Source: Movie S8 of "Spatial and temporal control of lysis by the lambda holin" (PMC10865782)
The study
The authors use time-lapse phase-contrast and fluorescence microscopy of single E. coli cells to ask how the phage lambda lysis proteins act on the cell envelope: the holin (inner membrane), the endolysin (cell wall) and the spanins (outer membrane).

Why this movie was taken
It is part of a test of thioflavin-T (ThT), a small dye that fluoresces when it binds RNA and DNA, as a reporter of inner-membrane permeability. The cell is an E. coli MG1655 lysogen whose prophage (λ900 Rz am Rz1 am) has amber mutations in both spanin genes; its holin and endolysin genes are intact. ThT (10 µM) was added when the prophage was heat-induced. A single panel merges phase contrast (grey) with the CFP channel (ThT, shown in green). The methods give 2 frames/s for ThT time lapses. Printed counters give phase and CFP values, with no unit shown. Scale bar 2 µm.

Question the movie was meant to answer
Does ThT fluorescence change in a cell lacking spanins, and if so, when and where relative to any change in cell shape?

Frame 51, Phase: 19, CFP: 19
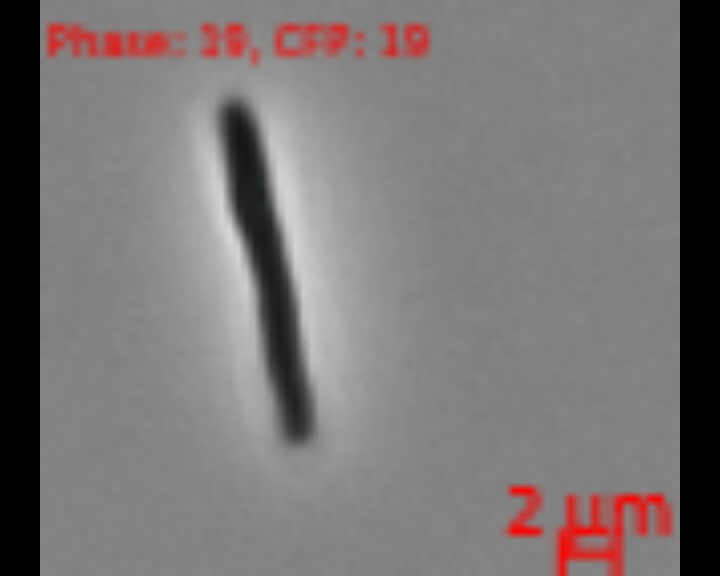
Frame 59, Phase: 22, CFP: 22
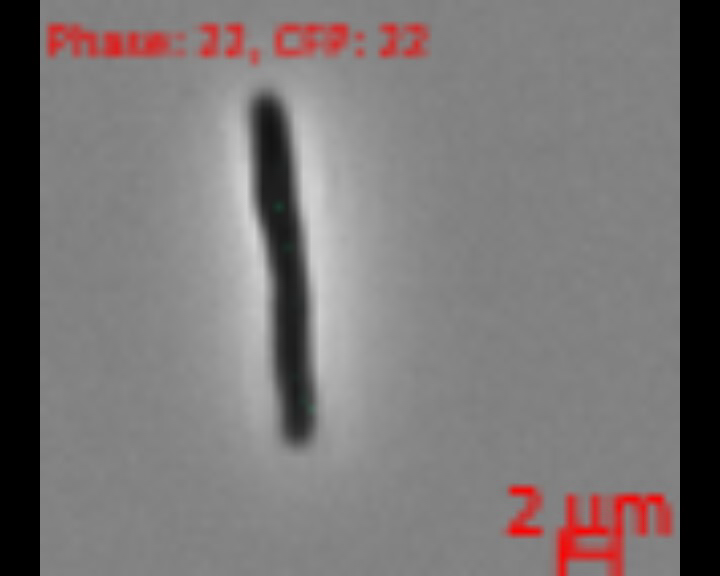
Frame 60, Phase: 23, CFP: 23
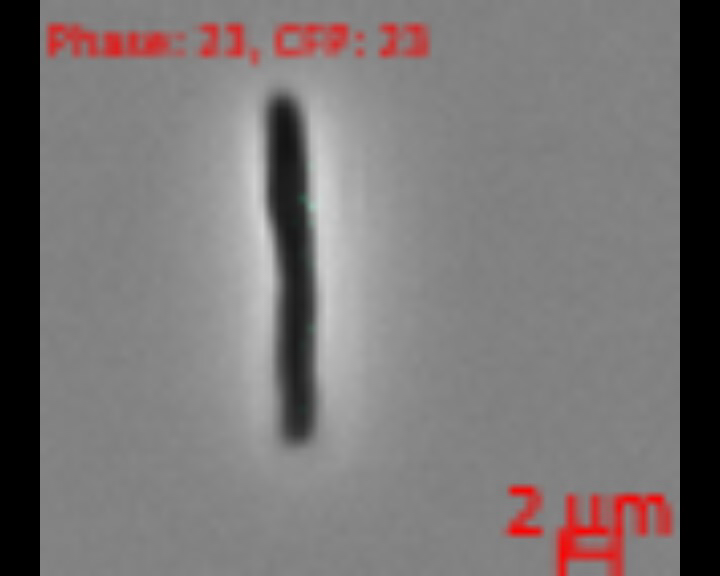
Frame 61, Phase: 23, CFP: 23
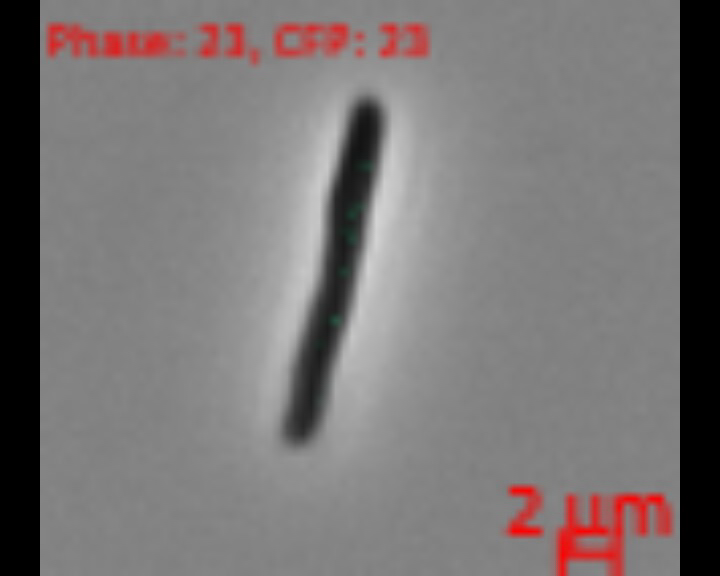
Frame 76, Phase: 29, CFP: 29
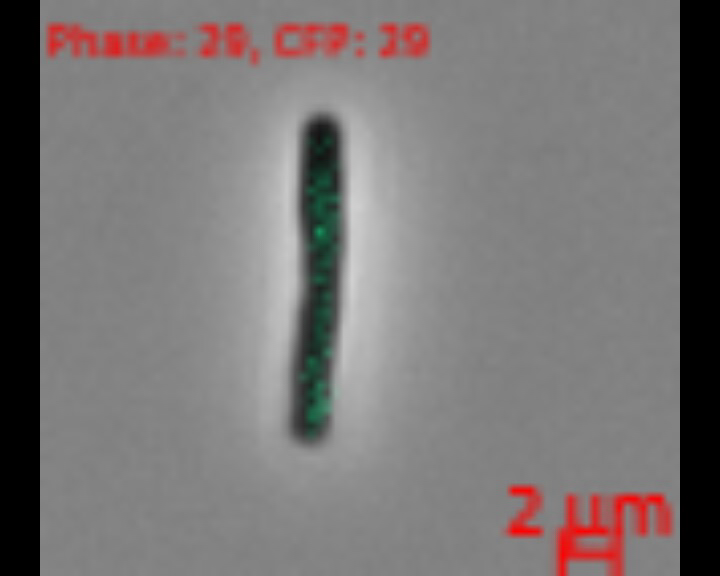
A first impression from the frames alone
ThT becomes detectable while the rod is still full length, several counts before shortening and well before swelling. Seen: specks persist on the cell from about frames 57-63 while length, width and bend are unchanged. Signal is denser by frame 70 and covers most of the rod by frame 76; measurable shortening begins at about counts 26-27 and swelling only after frame 79. Established: endolysin reaches the wall only after holin opens the inner membrane. Inference: ThT separates the inner-membrane step from the wall step in one cell without spanins, so the early rise does not need outer-membrane disruption. This is the main result and gives a lag that could be measured per cell.

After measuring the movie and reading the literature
Dye enters before the spanin-less cell shortens
In the one filmed cell whose phage lacks the outer-membrane-breaking proteins, a nucleic-acid dye becomes visible inside about five seconds before the cell measurably shrinks, which the authors already reported for 15 such cells.

What cannot be tested here comes first: there is one spanin-null cell, no raw fluorescence, and no independent reporter of inner-membrane opening. Within that limit the reader's observation holds, and it is the paper's own result.

Phage lambda breaks its host in layers: holin opens the inner membrane, endolysin cuts the wall, and spanins disrupt the outer membrane. Without spanins the cell becomes a sphere. In this cell (1 of 1), specks of ThT, a dye that brightens on nucleic acid, flicker at frames 44-55 and are continuous from 56. Length and width leave baseline at 69-71, or length at 72-74 with a longer baseline. The gap is about 5-7 printed counts. Signal stays in the cell while background stays at zero, and it starts before the swing that slightly softens the image and disturbs the length reading. Widening begins with shortening, not after frame 79 as the reader wrote.

Measurements against a clean two-step reading are as follows. As a fraction of final change, ThT leads by 8 frames at 1%, 3 at 10% and none at 50%. It is at 5-10% of final when shortening becomes detectable, so most of the rise accompanies the collapse. In the wild-type cell of S7, ThT precedes blowout by 11-13 counts and specks precede the 3 SD length loss. At matched fractions, however, its lead over shortening ranges from several frames to none, or slightly the reverse, depending on baseline; width under one baseline moves first. S7 therefore supports dye before lysis, and only weakly dye before shortening.

The S9 cell, with no holin but a secreted endolysin, shortens by about 10% with ThT zero in 100 of 100 frames, then lights up on rupture. Shape change of that kind does not create the displayed signal. Holin lesions admitting dye remain the best explanation, but the cause is inferred. S9 does not exclude failing dye efflux after loss of membrane energy, because it lacks the holin. Hyperpolarisation is less likely, since energy loss precedes lysis. The genotype shows that spanins are not needed for the rise; whether any other outer-membrane change contributes is untested.

The source paper states the ordering for this genotype (10.3 s, n = 15, SD 5.2), cites this movie, and shows it in Fig 7B and C. My one-cell value is about one SD below that mean. What is left is a measurement detail, so this scores low.

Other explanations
1. ThT and shape change together and ThT is only easier to detect. For: half-maxima coincide in S8 (86 v 86); in S7 matched fractions coincide with one baseline (10%: 170 v 170; 50%: 190 v 190). Against: in S8 ThT still leads at 1-10%. About 12% as the whole story; likely part of the lag.
2. ThT reports hyperpolarisation or a blue-light response. For: read this way in E. coli under 440 nm light (PMC11928028), near the 401-445 nm used here. Against: PMF loss precedes lambda lysis by about 19 s, which should lower such a signal; S9 shows none. About 5%.
3. PMF collapse stops efflux of ThT, so dye accumulates before large holes. For: many transporters set cationic dye accumulation in E. coli (PMC6704527). Against: I found no evidence for ThT itself; S9 and Delta(SR) cannot separate it because both lack holin. About 8%, alone or in part.
4. Focus, drift or compression specks. Against: confined to the cell, persistent, growing overall, background zero, onset before the swing. For: early specks at 44-55 are intermittent, so onset before 56 is not claimed. Under 2%.

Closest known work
PMC10865782 (source; relevant passages and Figs 2, 7, 8 opened): same result, genotype and movie, n = 15. Left over: only the frame-by-frame matched-fraction comparison in one cell, a measurement detail and not a new finding.
PMC12162936 (passages opened): T4 holin makes E. coli stain with propidium iodide and hole-defective variants do not; same dye-entry logic, but fixed time points and no spanin-null timing.
PMC11928028 (passages opened): ThT rise in E. coli read as hyperpolarisation under 440 nm light; no phage.
PMC6704527 (passages opened): efflux transporters govern cationic dye accumulation in E. coli; no phage.
PMC5295617 (title and opening of abstract only): spanins needed for outer-membrane disruption.

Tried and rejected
A first segmentation picked the black side bars and was redone. Rejected as causes: duplicate frames, saturation at onset, focus and drift. Shape-driven dye signal: not supported by S9, which shortens with zero ThT. A clean two-step interval: rejected, because the lead shrinks from 8 frames to 0 with fraction. S7 as a firm repeat of 'ThT before shortening': narrowed, because the order at matched fractions changes with the baseline chosen. Searches for ThT efflux in E. coli and single-cell dye entry in lambda lysis found nothing closer.

